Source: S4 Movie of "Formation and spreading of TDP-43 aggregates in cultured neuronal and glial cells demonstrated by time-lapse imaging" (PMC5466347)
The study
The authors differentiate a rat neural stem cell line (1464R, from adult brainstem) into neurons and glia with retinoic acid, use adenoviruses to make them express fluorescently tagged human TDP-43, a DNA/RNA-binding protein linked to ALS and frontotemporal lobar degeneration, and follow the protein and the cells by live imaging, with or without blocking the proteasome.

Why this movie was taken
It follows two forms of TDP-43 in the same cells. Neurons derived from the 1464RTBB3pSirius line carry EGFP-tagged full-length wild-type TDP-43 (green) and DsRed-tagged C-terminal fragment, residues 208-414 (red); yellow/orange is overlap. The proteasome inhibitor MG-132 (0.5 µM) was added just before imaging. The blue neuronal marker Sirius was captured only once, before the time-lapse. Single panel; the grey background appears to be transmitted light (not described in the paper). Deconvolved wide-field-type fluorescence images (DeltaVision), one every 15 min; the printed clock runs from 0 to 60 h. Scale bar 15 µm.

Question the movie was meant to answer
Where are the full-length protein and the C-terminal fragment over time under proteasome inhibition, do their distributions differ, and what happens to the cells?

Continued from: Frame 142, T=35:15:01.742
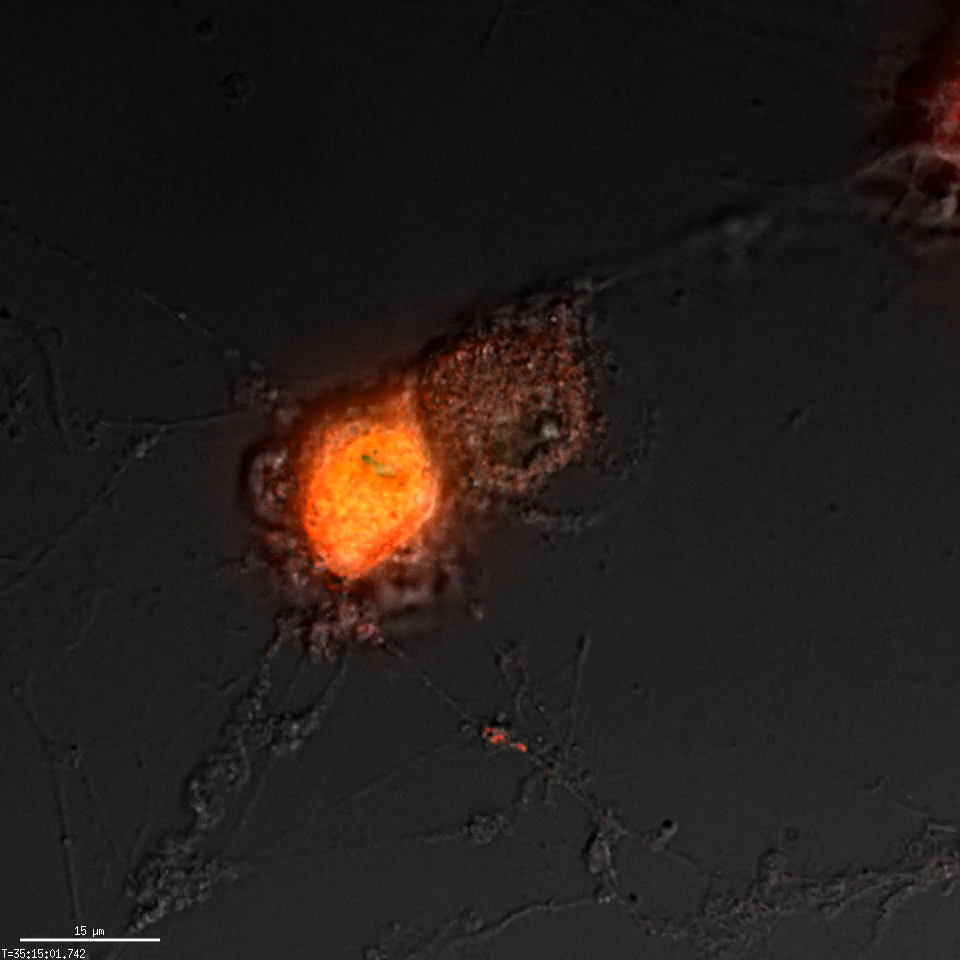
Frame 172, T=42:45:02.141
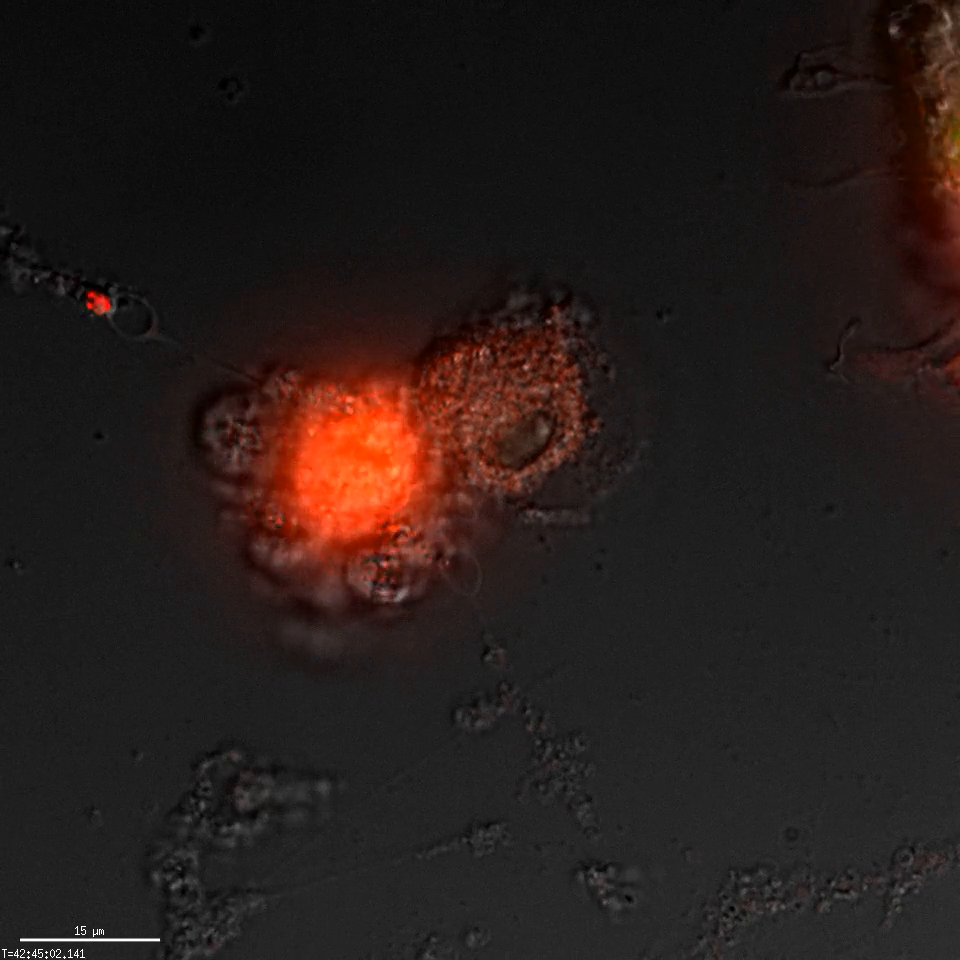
The heavily loaded neuron probably dies abruptly at about 39:15-39:45. Until then full-length TDP-43 and fragment overlap strongly, although the last nuclear streak fades by 37:45 and the soma's outline softens from about 38:15 as it rounds out of focus. EGFP summed over the soma then drops by more than a third within half an hour and stays level, while blebs or vacuole-like bodies stand out around the soma. In the halo, where DsRed is not saturated, the fragment loses only about 6% against 28% for full-length protein. A sudden step like this fits membrane failure releasing soluble full-length protein while most fragment stays behind, as in the neighbour; acidification of the dying cell could add some EGFP dimming.

If leakage is the cause, much of the full-length protein was not firmly trapped by the fragment, weakening my earlier suggestion of trapping.

The neighbour keeps its granular fragment and a smooth, shrunken nucleus, as a stable corpse would. Neurites fragment and detach from the neuron. A fragment-filled swelling on a neurite beneath the neuron breaks loose from about 36:30 and reaches the tangle under the soma; probably the same remnant passes the dying cell after 40 h and is carried off along a strand on its other side, perhaps by recoil. Cells carrying both forms enter at the far edge, perhaps the earlier cluster returning.

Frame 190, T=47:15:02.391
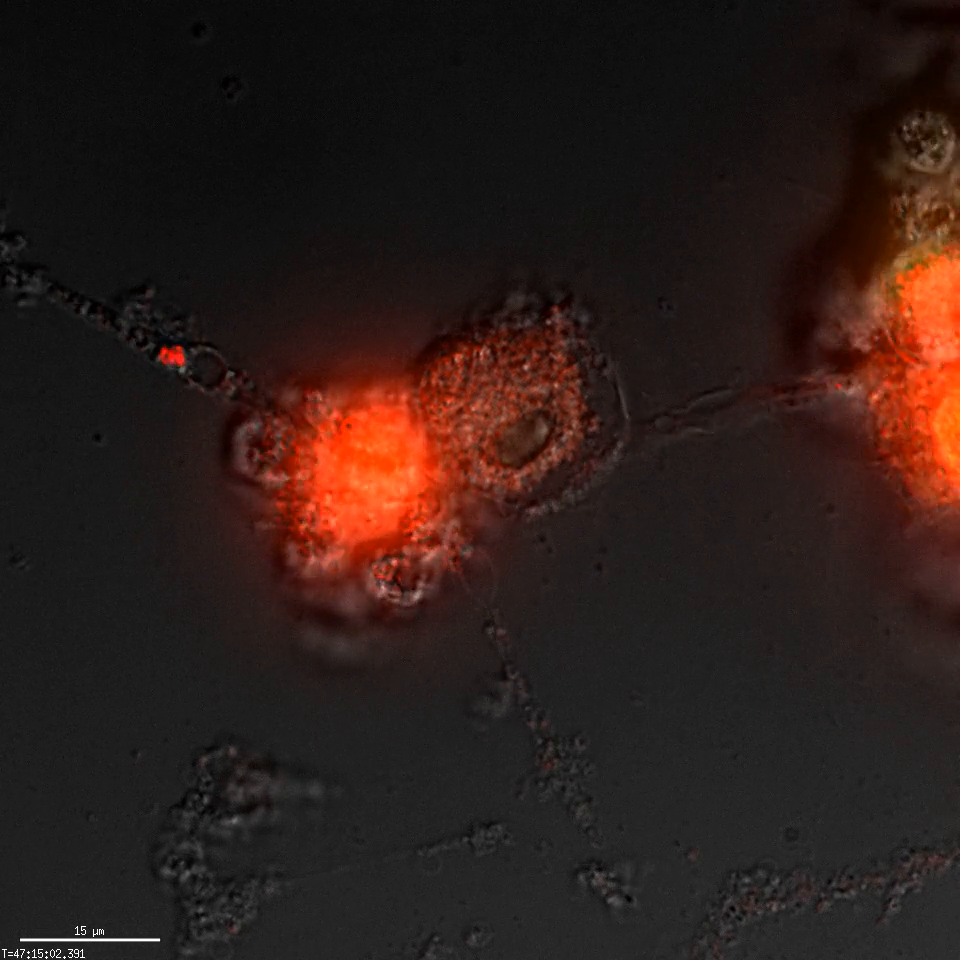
At least some cells in the returning cluster are alive and motile after 47 h of MG-132. A broad, ruffled process carrying fragment probes toward the dead neighbour, its fine tips reshaping and pausing around 44-45 h, then lengthens to meet the corpse's margin by 47:15 as bright somata follow it into view. Such probing suggests working actin and adhesion rather than passive drift, though tension along the process may also draw the cluster in. Whether it will pull on or engulf the corpse is unknown.

At 43:30 one cluster cell briefly shows a crescent-shaped nucleus rich in full-length protein beside an intense fragment mass. Heavy fragment load therefore does not always abolish nuclear retention, even this late; the mass may be indenting the nucleus.

The neuron and neighbour keep their fragment signal and barely change, consistent with retained, poorly soluble protein in corpses. The small remnant returns about 10 µm along its strand toward the neuron, so the one-way recoil I proposed is too simple; shifting tension from elsewhere fits better.

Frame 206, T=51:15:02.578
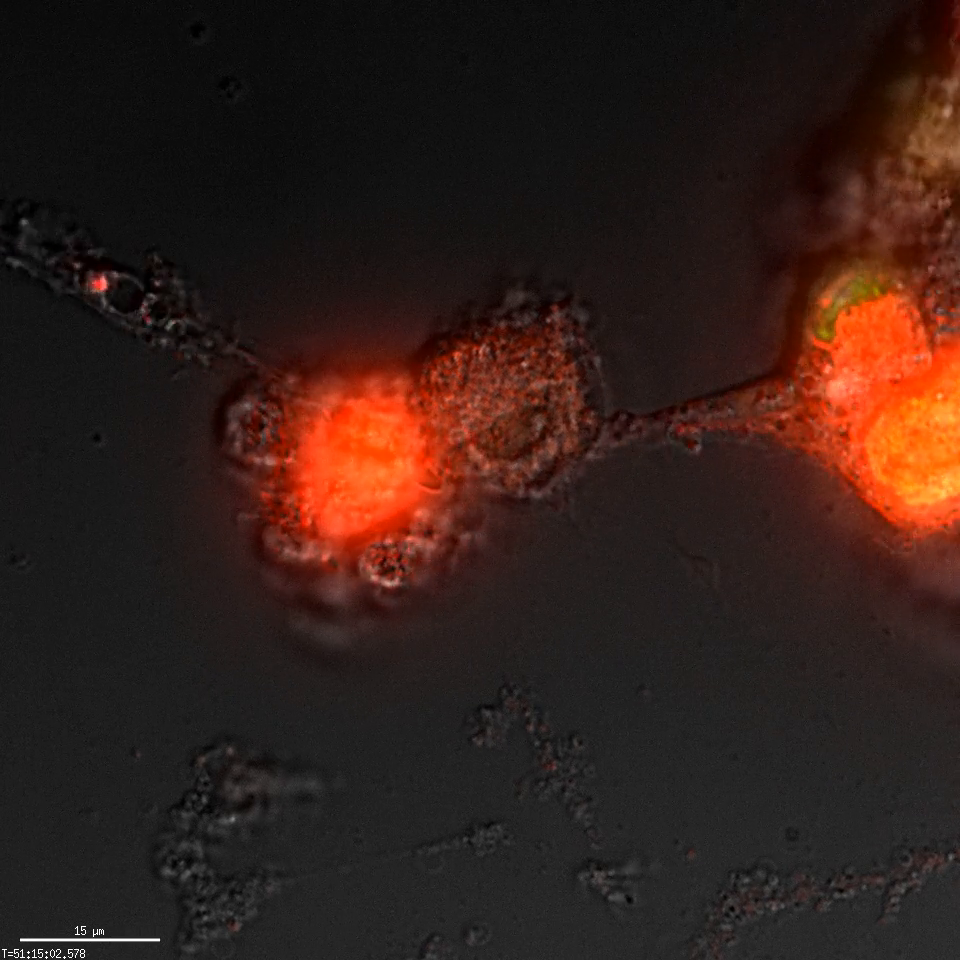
A cluster cell turns its probing process into a sustained, load-bearing attachment to the dead neighbour. The process reaches along the corpse's lower margin by 48:00, thins around 48:30-49:15, then re-extends and by 51:15 is a thick, straight arm tapering from a fragment-filled base. Renewed actin-driven extension followed by contraction would fit, supporting active adhesion this late in MG-132. The corpse's pale margin draws in and its nuclear outline fades, perhaps through pulling or further decay, though focus could contribute to the fading; engulfment is not visible.

A crescent nucleus rich in full-length protein stays beside an intense fragment mass from 48:30 onward, so such retention can last hours, and its brevity at 43:30 may have been only a matter of view. The adjacent cell instead shows strong overlap, so the two forms' arrangement differs between heavily loaded cells.

The dead neuron keeps its fragment. The small remnant moves about 11 µm away from it again, supporting shifting tension along the strand, while the strand beneath the soma detaches.

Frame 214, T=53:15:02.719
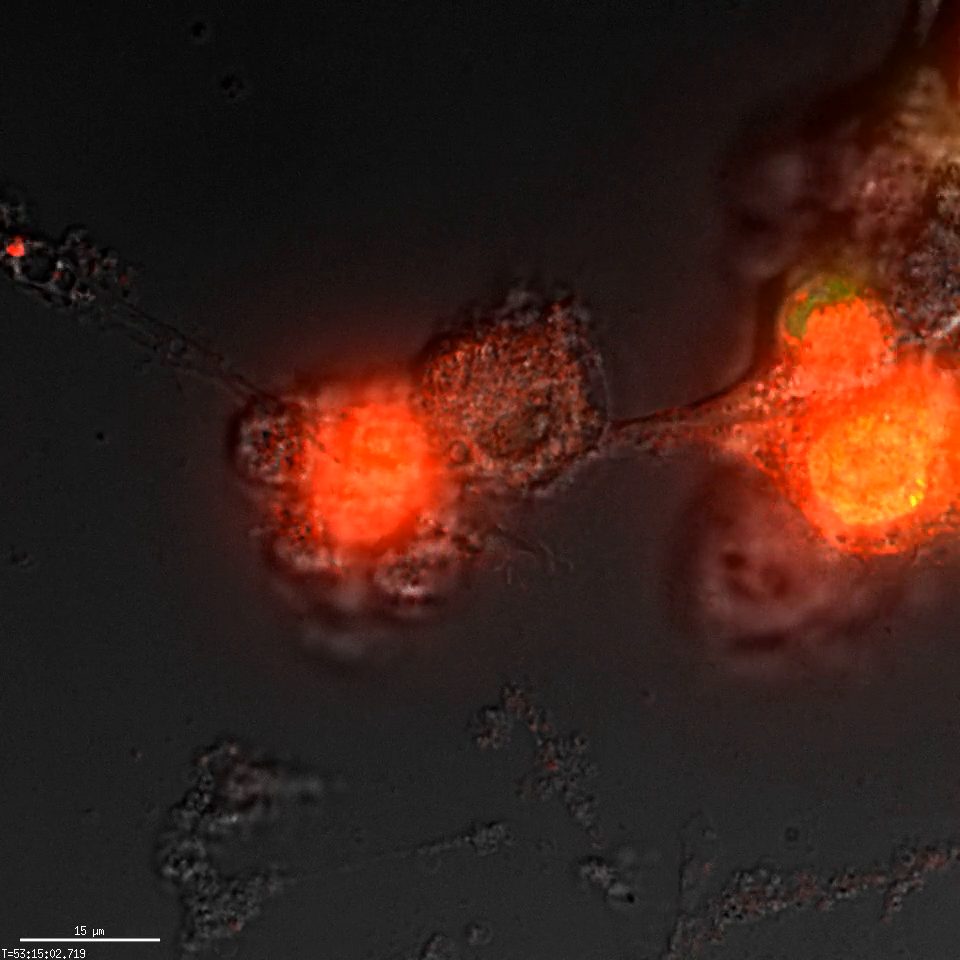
The cluster is hauling itself toward the dead neighbour, which acts as a fixed anchor. The connecting arm shortens from the cluster side and its small side branch is absorbed by about 52:15, while the fragment-filled base broadens and the brightest soma advances about 7 µm; the corpse's margin barely moves. Actomyosin contraction with forward flow of cytoplasm fits best, though pushing by cells behind could help.

With more of the brightest cell in view, its overlap of full-length protein and fragment proves densest in a round, nucleus-sized area inside a fragment-richer rim. Full-length protein may therefore still be nuclear, beneath or above fragment, so my contrast with its crescent-nucleus neighbour may be overstated. A few EGFP-rich spots at its edge could be small full-length accumulations.

A faint, out-of-focus rounded body emerges beneath this cell from about 52 h, either another cell carried along or a large bleb. The dead neuron keeps its fragment, while the small remnant travels another 10 µm away along a thinning strand.

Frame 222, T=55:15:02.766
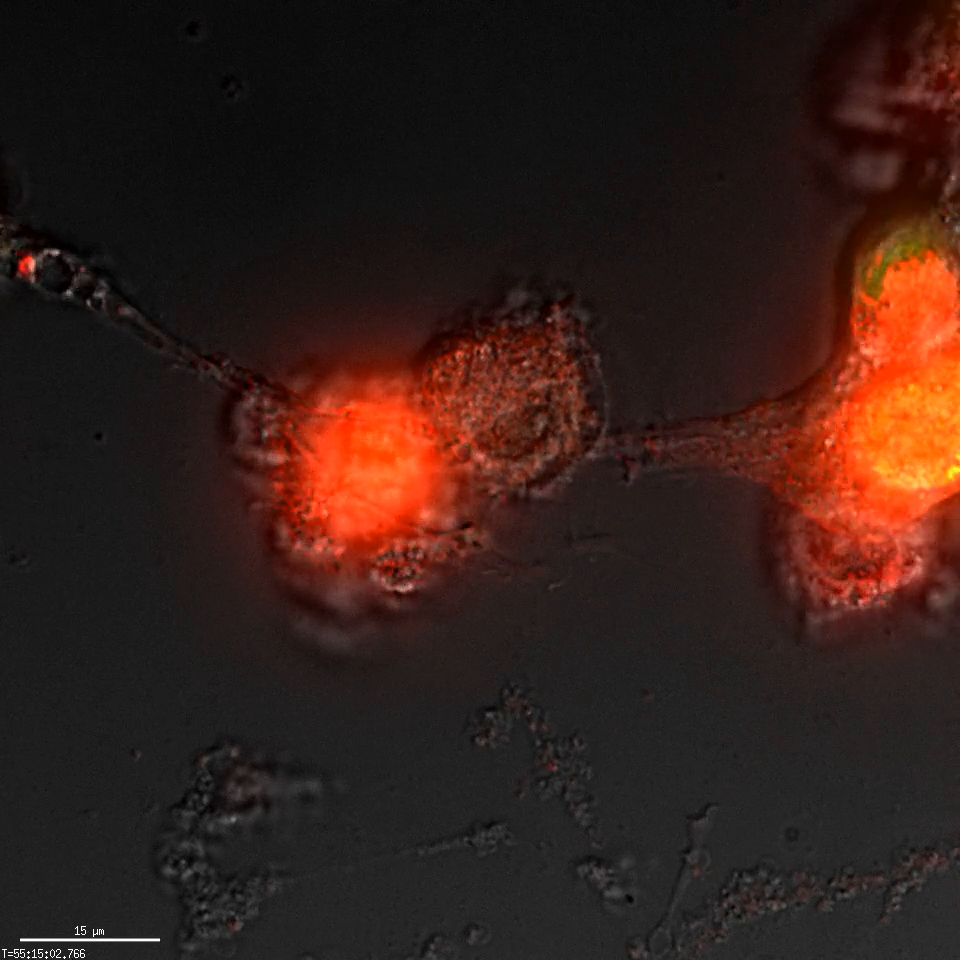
The cluster's advance reverses: from about 54:00 its brightest soma is drawn back roughly 6 µm from the dead neighbour, which stays in place. The connecting arm lengthens and its base spreads into a broad fan of granular fragment, while its tip still reaches the corpse by fine threads. Stronger pulling from the cluster's far side would fit, with the arm's cytoskeleton and membrane yielding without complete detachment. My "hauling itself" reading therefore described only a temporary advance in an unsettled balance of forces.

The rounded body under the brightest cell comes into better focus by 54:00, and its granular fragment surrounds a darker, nucleus-like area, so it is more likely a cell than a bleb. It shows no evident full-length protein and travels with the cluster.

The crescent nucleus keeps its full-length protein and the brightest cell keeps its rounded zone of strong overlap, so neither arrangement visibly changes despite the pulling. The dead neuron retains its fragment.

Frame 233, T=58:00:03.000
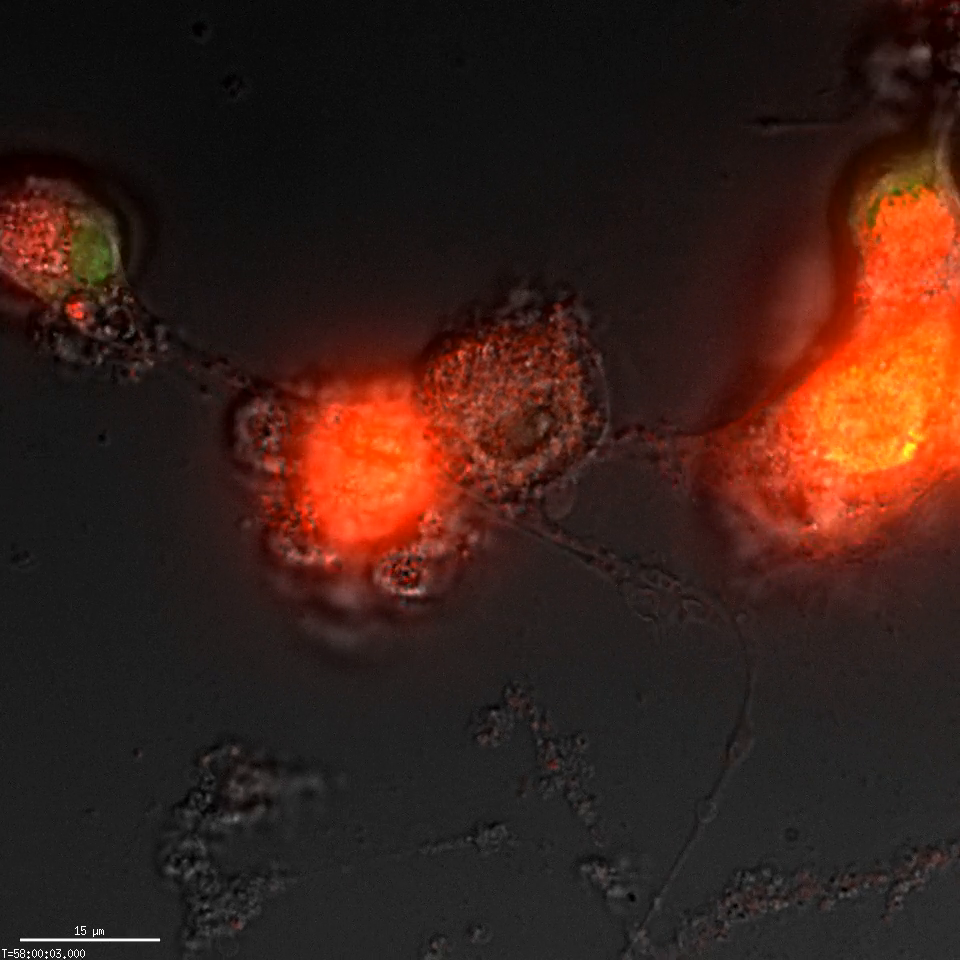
A cell that still separates the two TDP-43 forms arrives along the strand from the side away from the cluster. It enters view from about 56:15, and by 58:00 full-length protein marks a compact nucleus beside granular cytoplasmic fragment. Nuclear retention can therefore persist after 58 h of MG-132, perhaps helped by a lower fragment load. The small remnant moves about 7 µm back toward the dead neuron ahead of this cell, so the cell's movements may have caused the remnant's earlier shuttling.

The cluster advances again and its arm shortens, confirming unsettled forces. The brightest cell shows a whole oval zone of overlap inside a fragment-rich rim, strengthening the view that its full-length protein is still nuclear. The fragment-only cell becomes hard to distinguish, probably overlapped by it.

Below the corpses, a thin process lengthens about 15 µm between 56:30 and 57:30 and by 58:00 appears joined to a beaded process from beneath them. Its lack of tagged protein suggests growth by non-expressing cells, although a strand swinging into focus could look similar.

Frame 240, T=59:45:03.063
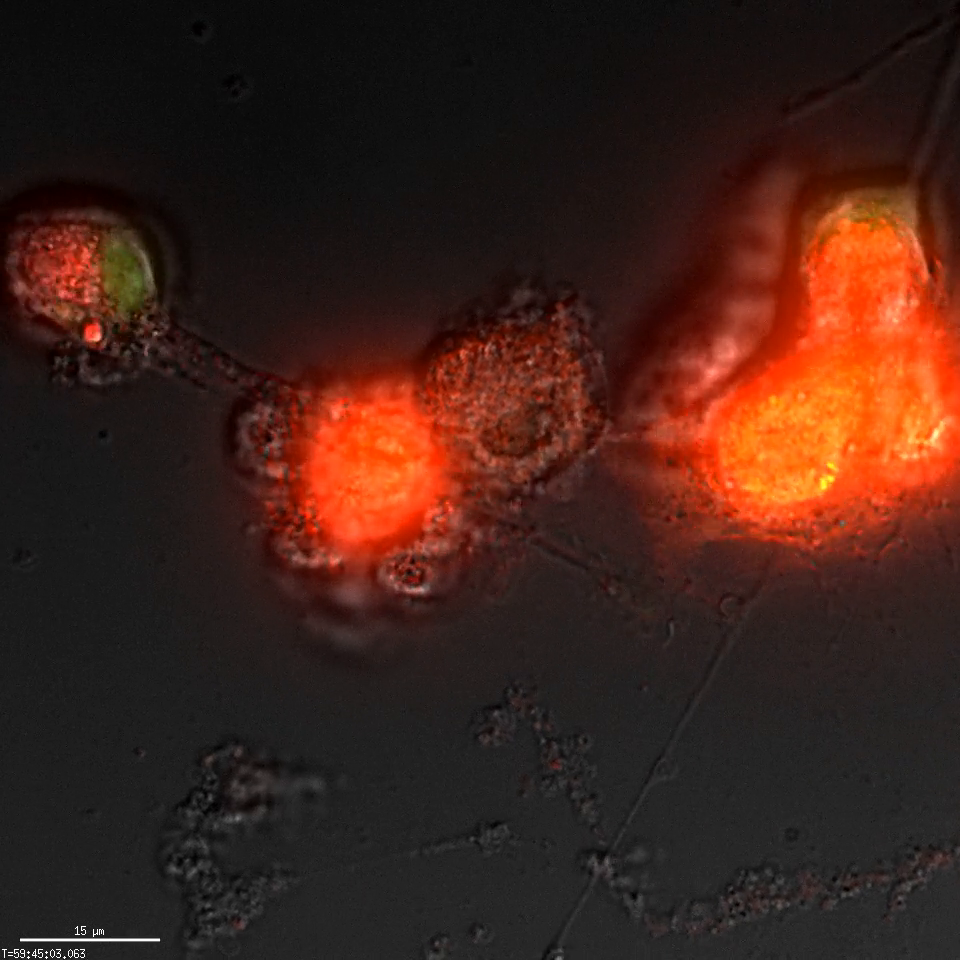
The cluster resumes crawling and pulling toward the dead neighbour: its brightest soma holds still until about 58:30, then advances about 9 µm by 59:45, and the connecting arm shortens to a short, tapered tether. A thin, granular skirt spreads along its lower margin from about 58:15, suggesting active, actin-driven spreading as well as contraction. Strands trailing behind it stay taut, so opposing pulls continue.

The thin process below separates from the beaded one by about 58:30, then straightens and meets the cluster by about 59:00. My reading of growth by non-expressing cells is therefore weakened; a strand swung and tightened by the cluster is at least as likely. By 59:30 a fine thread carrying fragment joins the skirt to this strand, as a point of attachment would.

The brightest cell keeps its oval zone of overlap, and the crescent of full-length protein persists, though thinner. The lower-load cell moves about 3 µm toward the dead neuron, taking the remnant with it, and still separates the two forms. Near 60 h of MG-132, the survivors thus show different arrangements, while both corpses retain fragment. Without an untreated control, the drug's share remains unresolved.

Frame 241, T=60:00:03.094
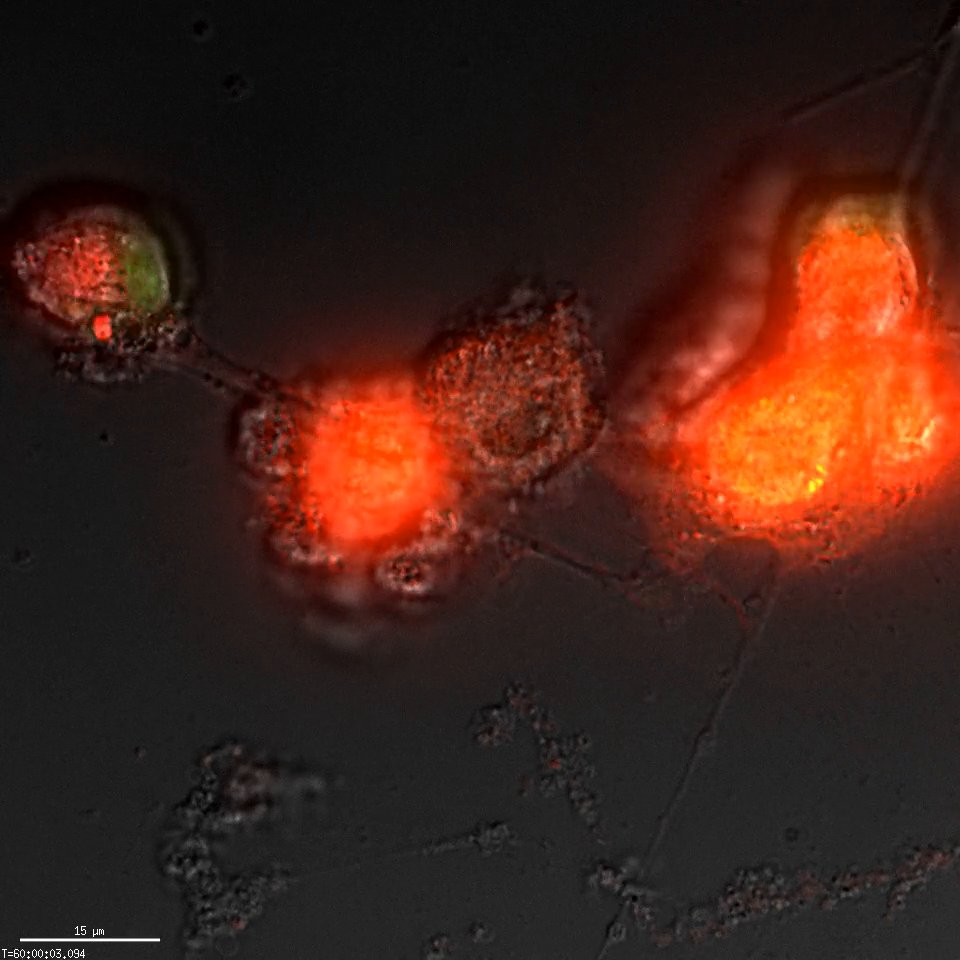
The cluster is still moving and pulling at 60 h, so some heavily loaded cells keep working actin and adhesion this late. Its brightest soma advances only 1-2 µm, but its granular skirt spreads toward the dead neighbour and blurs into the short tether. Fragment again marks the fine thread from the skirt to the strand below, which was already there at 59:30 and fainter at 59:45, so a change of filling or focus is likelier than new extension.

That strand swings sideways by up to about 5 µm and carries nearby debris part of the way, supporting a mechanically pulled strand over the outgrowth I first proposed.

The lower-load cell moves another 1-2 µm toward the dead neuron with the remnant, still keeping full-length protein in its nucleus beside cytoplasmic fragment. The brightest cell keeps its oval overlap zone and edge spots, and both corpses retain fragment. The two forms therefore end separate in some cells and overlapping in others; this movie alone cannot say how much MG-132 caused.

